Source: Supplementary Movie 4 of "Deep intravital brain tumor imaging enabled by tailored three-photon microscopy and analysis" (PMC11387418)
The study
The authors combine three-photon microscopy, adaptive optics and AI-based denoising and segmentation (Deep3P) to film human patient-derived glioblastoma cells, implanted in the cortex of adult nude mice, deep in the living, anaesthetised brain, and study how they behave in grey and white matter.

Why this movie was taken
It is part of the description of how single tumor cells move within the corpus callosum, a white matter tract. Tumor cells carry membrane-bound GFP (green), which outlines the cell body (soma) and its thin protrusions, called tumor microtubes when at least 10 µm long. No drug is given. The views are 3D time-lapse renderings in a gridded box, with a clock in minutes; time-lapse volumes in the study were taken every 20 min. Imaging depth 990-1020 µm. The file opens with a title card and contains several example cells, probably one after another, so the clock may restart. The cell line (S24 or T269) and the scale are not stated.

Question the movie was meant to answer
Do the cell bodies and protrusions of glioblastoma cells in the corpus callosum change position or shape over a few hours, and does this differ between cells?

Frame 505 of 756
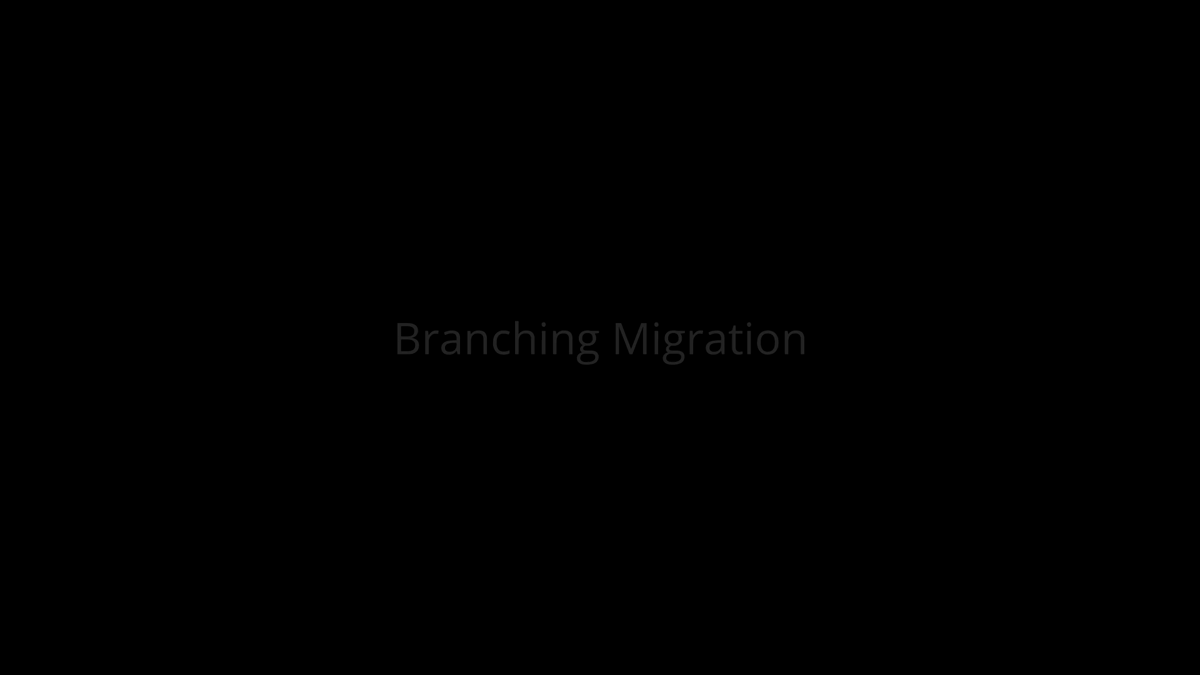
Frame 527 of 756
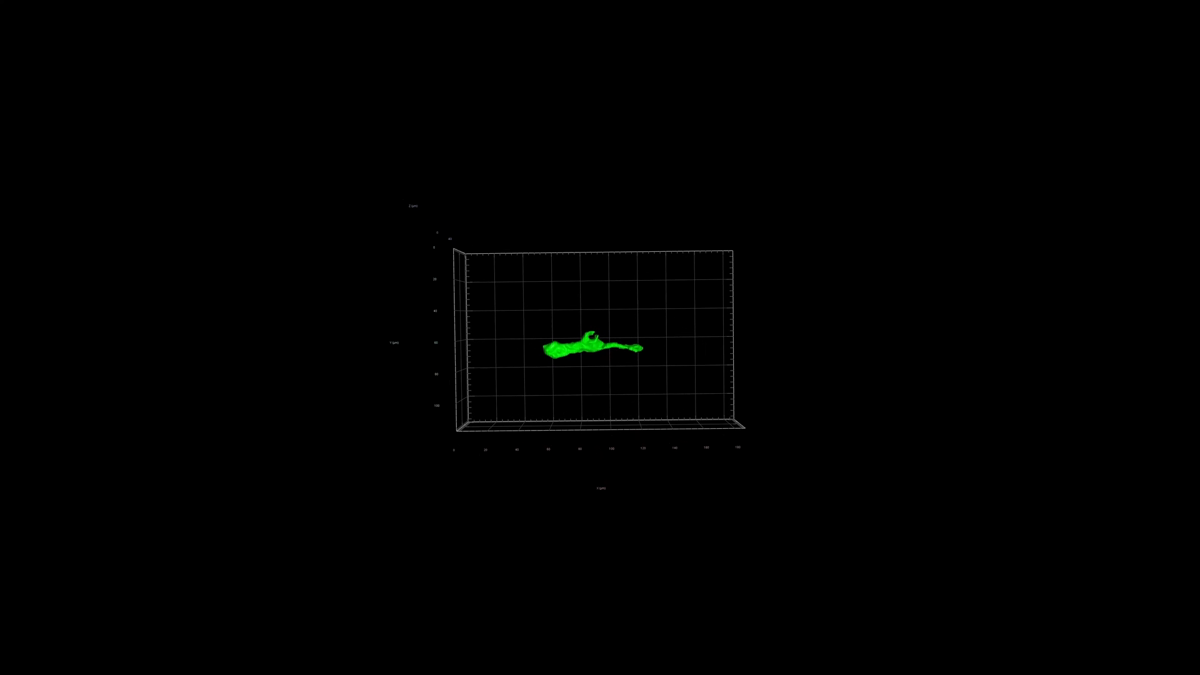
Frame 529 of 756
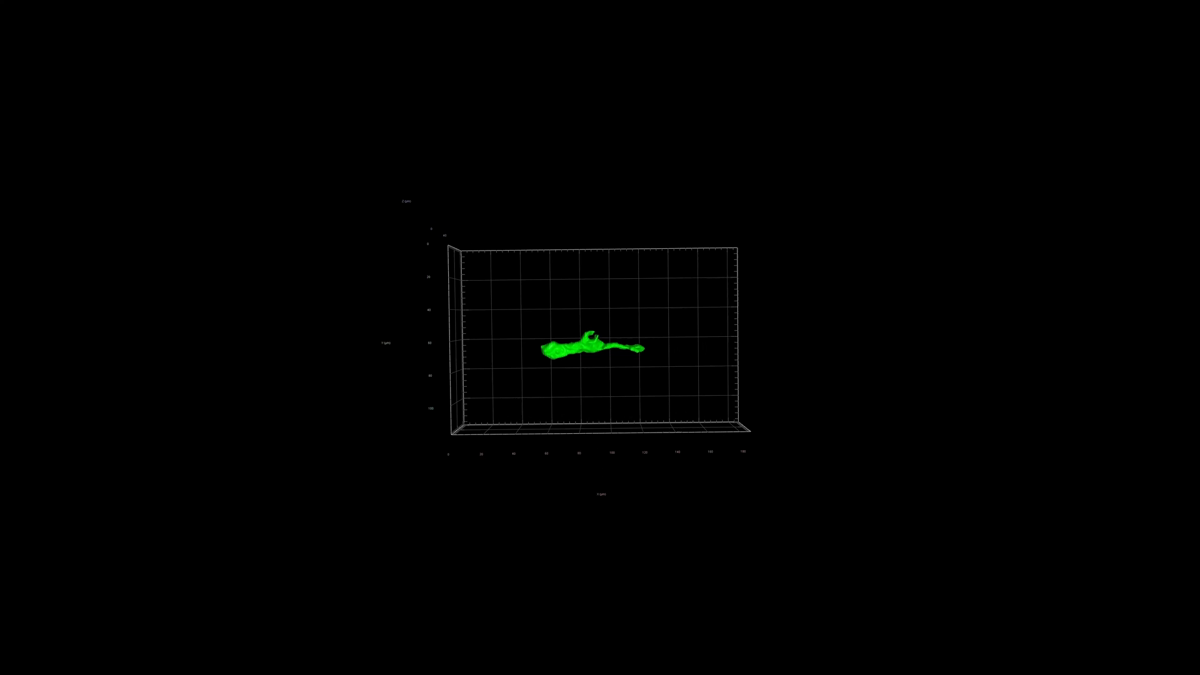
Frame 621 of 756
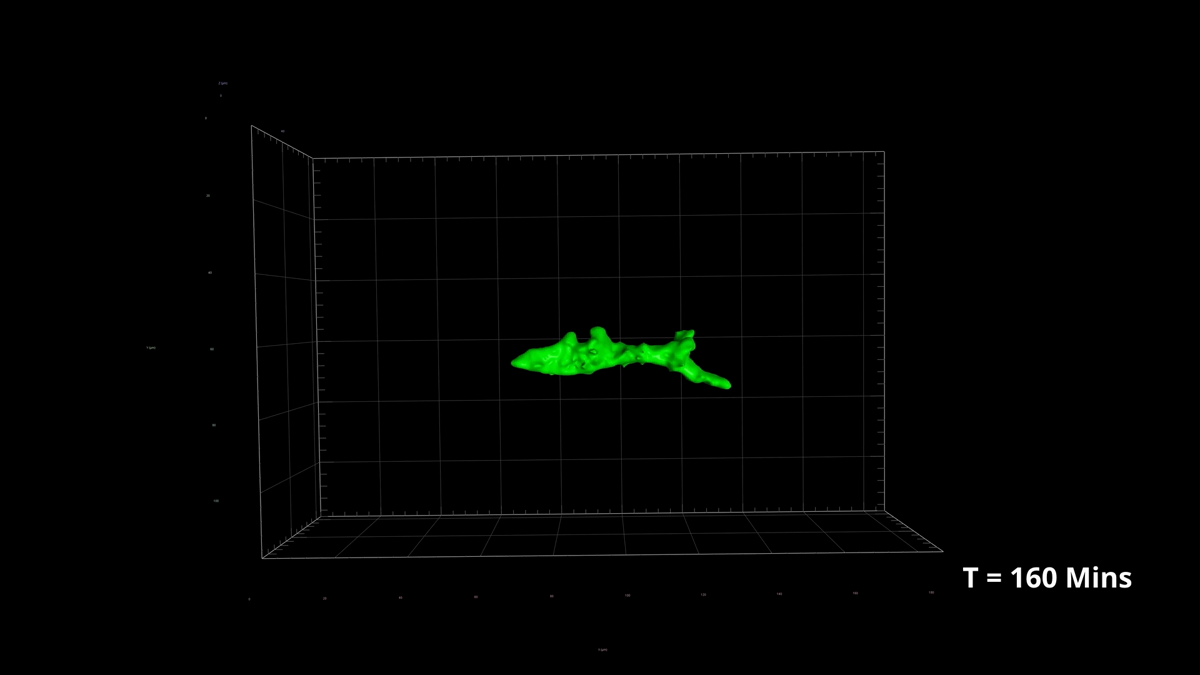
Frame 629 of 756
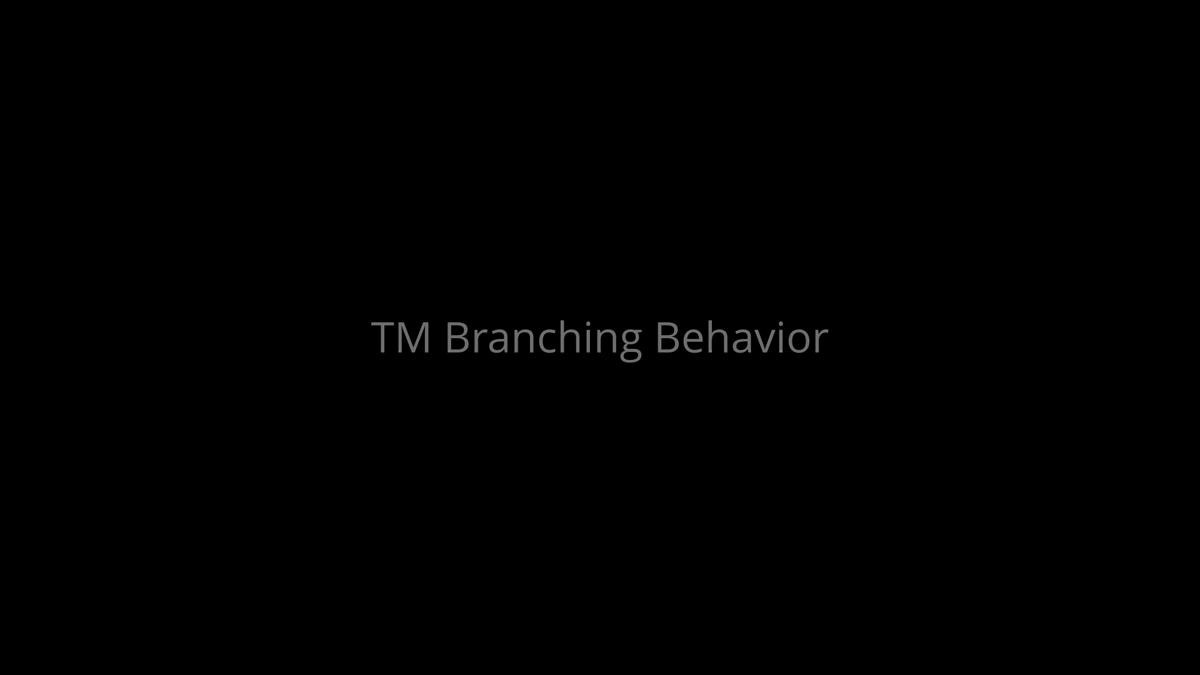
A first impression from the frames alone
Membrane ring around a gap of several micrometres, opening across the migration axis and staying fixed in the tissue, then opening into two horns. Seen: the hook is open at 0 min, a closed ring at 40 min, and two separate stubs at 80 and 140 min. Its base holds nearly the same grid position while the rear of the cell approaches. The hole is roughly 5 µm wide on the 20 µm grid and faces across the cell's long axis. Established: a gap this size is wide for one callosal axon and closer to a capillary or a small fibre bundle. Inference: the cell may briefly clasp a structure crossing the tract, such as a capillary, as an anchor or sensor, then let go. A loop formed by two protrusions touching would look the same.

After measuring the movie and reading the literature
Tumor cell opens and recloses a fixed ring
In one of one branching tumor cells shown, a side gap about 4 µm wide stays at the same spot in the white matter, closing into a ring, opening and closing again while the rest of the cell slides past; whether anything lies inside the gap was not tested.

What fills the ring is unknown: no vessel or myelin channel and no raw GFP stack is available for this cell, and it is a single cell. With that said first, the observation itself holds.

A glioblastoma cell in the corpus callosum, the paper's example of branching migration, carries a gap on its side. In nine volumes 20 min apart it is an open hook at 0 min, a closed ring at 20, 40 and 60 min, then open, with two clear horns by 140-160 min. A hole is enclosed in 3 of 9 volumes at all three thresholds used, and the back-wall grid is visible through it. By the Fig. 6c scale bar it is about 4-4.5 µm across.

The midpoint of the gap stays put to about 0.6 µm while the rear of the cell advances about 13 µm; the horns are the two sides of that gap. The same hole test finds nothing comparable in the other two migrating cells. Fig. 6c continues past the movie: at 200 min the ring is closed again, within about 1 µm of its early position by eye. So the cell has not simply let go, although this recurrence rests on one panel.

Several measurements weaken the clasping story. A plain side stalk on the locomotion cell also stays fixed as the body moves, so a fixed position does not require an object inside. The gap varies in width from about 3 to 6 µm. At 80 min the figure looks nearly closed while the movie looks open. Vessels beside perivascular callosal cells peak near 5-6 µm, a tight fit, though thinner ones are plotted in Suppl. Fig. 5i.

I give about 40% to some fixed object in the gap, 35% to two anchored protrusions meeting around ordinary neuropil, 20% to a hollow bulb or vacuole, and 5% to segmentation noise. The bulb rival is serious because the membrane label leaves interiors dark: Movie 6's dividing cell is rendered as a see-through ring, and Fig. 5h has dark-centred bulbs. Movie and figure both come from probability maps.

The paper pictures the ring but does not mention it in the passages I read. The nearest known behaviour is glioma extensions that bend vessels (PMC4102477); related are helical migration around axon bundles (PMC6503361) and coiling on fibres (PMC10497540). What remains new is one ring, in one cell, closing more than once at one tissue site.

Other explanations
(1) Two side protrusions attached to the tissue whose tips meet, with only ordinary neuropil between: about 35%. For: side processes come and go on this cell, including a downward one seen in Fig. 6c but absent from the movie, and an adherent side stalk on another cell is also fixed in place. Against: closed in three consecutive volumes and again at 200 min at one spot. (2) A hollow bulb, bleb or large vacuole outlined by membrane GFP: about 20%. For: Movie 6's dividing cell is rendered as a see-through ring; Fig. 5h has dark-centred bulbs with no vessel drawn through them; the paper notes nuclear shadows from membrane GFP; macropinosomes of 0.2-5 µm occur in glioblastoma cells (PMC10995506). Against: it should travel with the cell, and the gap is an open notch in 6 of 9 volumes. (3) Segmentation noise: about 5%. Against: stable over thresholds and present in rendering and projections; but both come from probability maps and are not independent.

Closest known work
Nearest, PMC4102477 (opened, passages): glioblastoma 'flectopodia', Cdc42-dependent extensions 7-30 µm long that contact vessels and pericytes and bend vessels within about 30 min, in brain slices. Same: glioma protrusions acting on a vessel. Differs: beaded, vessel-bending extensions, not a ring that opens and recloses at a fixed point. PMC11387418 (opened): the source; pictures the ring without comment in the passages read; reports perivascular invasion. PMC6503361 (opened, passages): glioma stem cells migrate helically around axon bundles about 100 µm wide in striatum; much larger scale, no single-cell ring. PMC10497540 (opened, passages): protrusions coil around fibres of 0.2-3 µm in culture, and Schwann cells around axons; not glioma, not in tissue. PMC10995506 (opened, passages): macropinosomes in glioblastoma cells; supports the vacuole rival. Left as new: in one cell, the repeated closing of a ring at a fixed callosal site.

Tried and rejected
Repeated frames: each time point is a held still, so the sample is nine volumes, not more. Threshold dependence: rejected for 20-60 min, partly accepted for the 80-min opening. Camera or field drift: grid camera steady from f559, figure neighbour displaced about 2 µm or less; the authors' own registration cannot be checked. Horns as a new structure: rejected, they are the two banks of the same gap. Permanent release: rejected by the 200-min panel. Fixed position as proof of an enclosed object: rejected, since a plain side stalk is also fixed. Vessel in the gap: not testable here.

